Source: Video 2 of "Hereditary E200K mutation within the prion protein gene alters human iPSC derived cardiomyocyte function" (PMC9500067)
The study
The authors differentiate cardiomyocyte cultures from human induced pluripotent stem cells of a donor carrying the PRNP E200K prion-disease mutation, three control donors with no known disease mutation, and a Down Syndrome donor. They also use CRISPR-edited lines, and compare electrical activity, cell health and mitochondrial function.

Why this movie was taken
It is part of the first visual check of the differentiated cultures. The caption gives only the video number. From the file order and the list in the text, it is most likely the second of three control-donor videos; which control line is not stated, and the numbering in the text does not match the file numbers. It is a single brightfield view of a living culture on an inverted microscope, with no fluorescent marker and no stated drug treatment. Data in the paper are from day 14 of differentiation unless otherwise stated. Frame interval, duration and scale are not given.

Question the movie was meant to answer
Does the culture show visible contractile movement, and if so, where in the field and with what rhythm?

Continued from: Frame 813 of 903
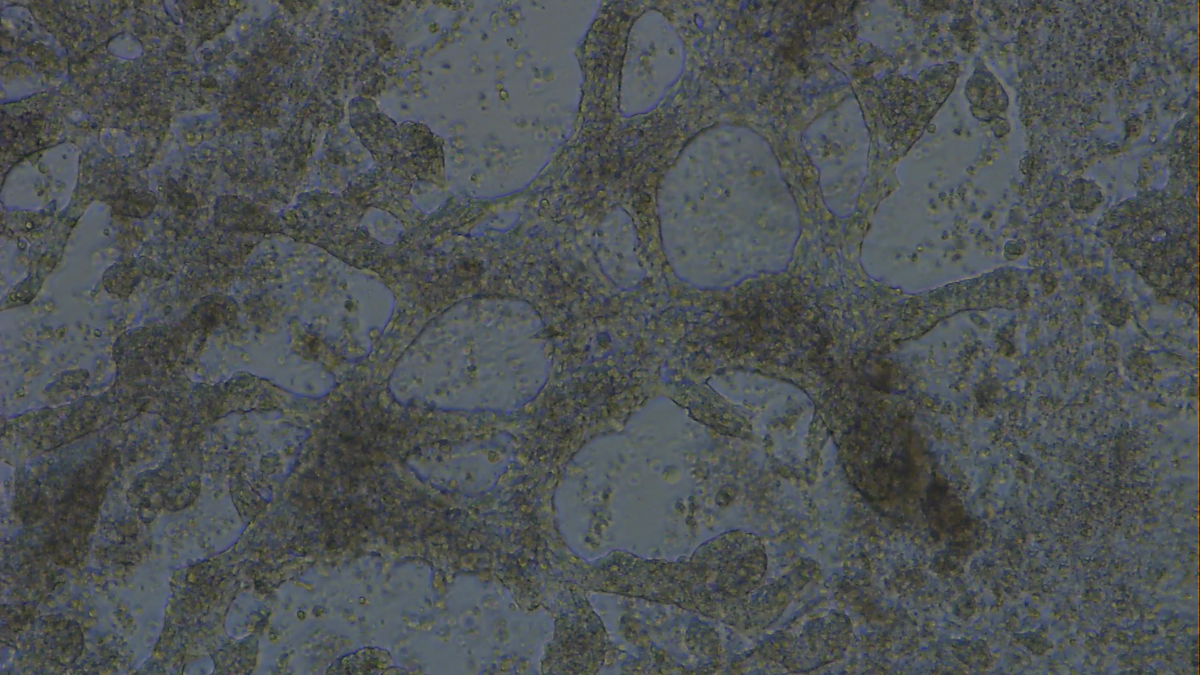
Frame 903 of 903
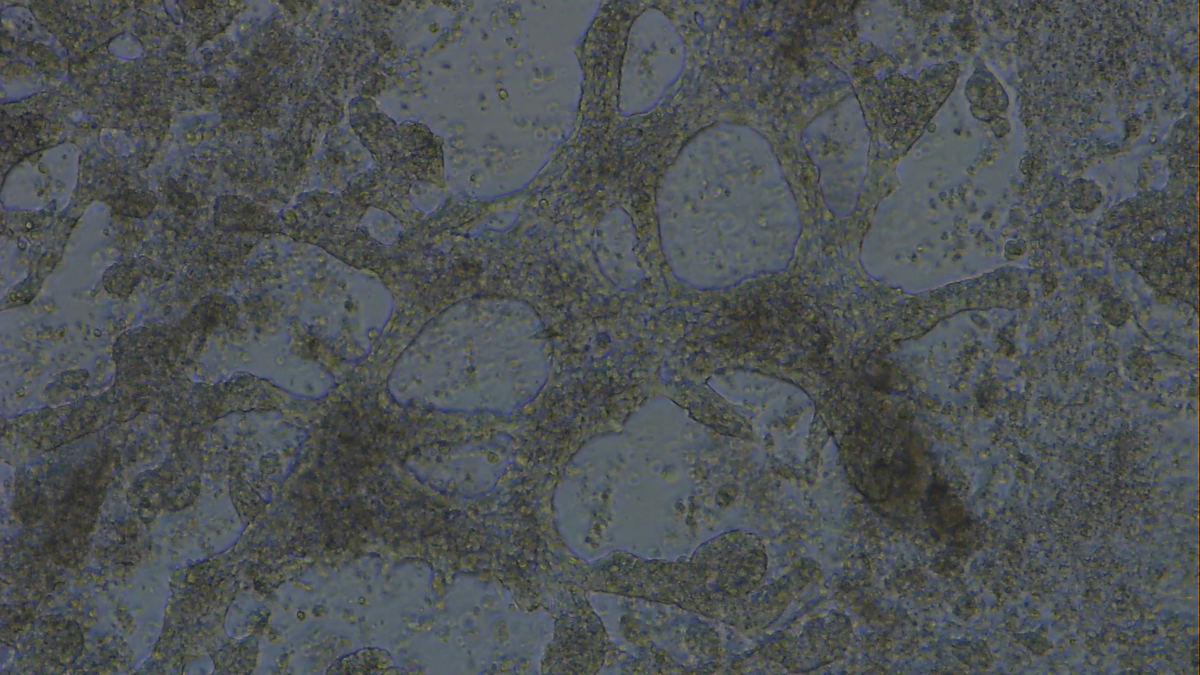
The culture completes one more beat and then rests. The distant cell sheet moves near 817, the central pull starts near 827 and peaks about 831–833, and the fast recoil is over by 839. At 845 the central tissue is already displaced away from the dense pile, with the oval narrowed and the ridge held toward the centre. This late phase peaks near 857. From 859 to 875 the lower and near rims move back toward the pile and the ridge and far rim let go, reopening the oval.

Motion then nearly stops, apart from a slight excursion near 889, and no full pull follows by 903. About 76 frames have passed since the last pull began, which is still shorter than the longest gaps seen before. The quiet ending therefore need not mean that beating has stopped.

The pulls near 685, 765 and 827 are about 80 and 62 frames apart. Long and short gaps thus alternate while the sheet leads, and no single period fits. The movie shows sustained contraction in an intact network, with an uneven rhythm. Without a frame interval, it gives no beats per minute.

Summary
The culture is a living network of coupled cells, probably cardiomyocytes mixed with non-muscle cells, that contracts spontaneously without visible remodelling. Each beat has two parts. The central strands are pulled sharply toward the base of the dense pile; then they drift past their resting position, peaking about 24–34 frames later, while the thick dark ridge and the far side of the round opening are held toward the centre from the opposite direction. All then relax together. Presumably calcium release drives the shortening, and calcium removal and elastic recoil reset it. The two-sided convergence makes later or longer shortening between the oval and round openings more likely than passive overshoot.

Fourteen central beats begin near frames 7, 89, 147, 213, 263, 327, 373, 431, 487, 541, 627, 685, 765 and 827, at intervals of about 46 to 86 frames. Long rests precede 89, 627 and 765, and no further beat follows 827 before the movie ends. Attachments look alike at frames 1 and 903.

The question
Yes, the culture contracts visibly. Movement is strongest in the central network: the pile, the strands around the oval and small openings, and the near rim of the round opening, reaching slightly over 1% of the field width. The ridge also moves, by nearly 1%, but later and for longer. The cell sheet far from the ridge moves little, and the field beyond the ridge hardly at all. Frames 5–20, 625–641 and 763–777 show the pull and recoil best.

The rhythm is sustained but irregular: fairly continuous from about 147 to 541, with pauses before and after. The movie answers clearly whether and where the tissue moves, and in relative terms with what rhythm. Beat times are good to a few frames, and no frame interval means no beats per minute. Human stem-cell-derived cardiomyocytes generally show beat rate variability (PMC6773847), so irregularity alone is not evidence of disease.

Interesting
First, the activation order reverses twice. In the beats at 7–147 and 627–827, the distant cell sheet moves about 8–12 frames before the centre. From 213 to 541, the base of the pile moves first and the sheet follows by about 8–18 frames. The pile's outward swing disappears in these beats, but the oval's upper and far rims move as far as before, so the contraction changes direction more than strength. Two competing pacemaking sites would explain this; changes of activation site are known in neonatal rat cardiomyocyte layers (PMC4452796). I am confident of the order of movement, less so of its electrical cause; calcium or voltage imaging would test it.

Second, pace follows the leader. Intervals average about 55 frames while the pile's base leads and about 68 while the sheet leads, when long and short gaps alternate (82, 58 early; 58, 80, 62 late). A faster site capturing the network would fit; intermittent block or triggered activity remains possible. There are few cycles, so long multielectrode recordings are needed.

Third, a small patch at the edge of the field, beyond the openings near the ridge, probably keeps its own slow rhythm. It twitches faintly near 143, 276, 418, 555, 687 and 816, about 135 frames apart and at no fixed point in the central beat, which suggests an electrically isolated island. The movement is tiny, so this is tentative.

Fourth, the second phase follows every beat. Calcium imaging before and after blocking contraction with blebbistatin would test delayed activation, which predicts a late calcium signal that survives the block. The rhythm itself might change, since active force contributes to the complexity of spontaneous activity in murine cardiomyocyte cultures (PMC9541716).

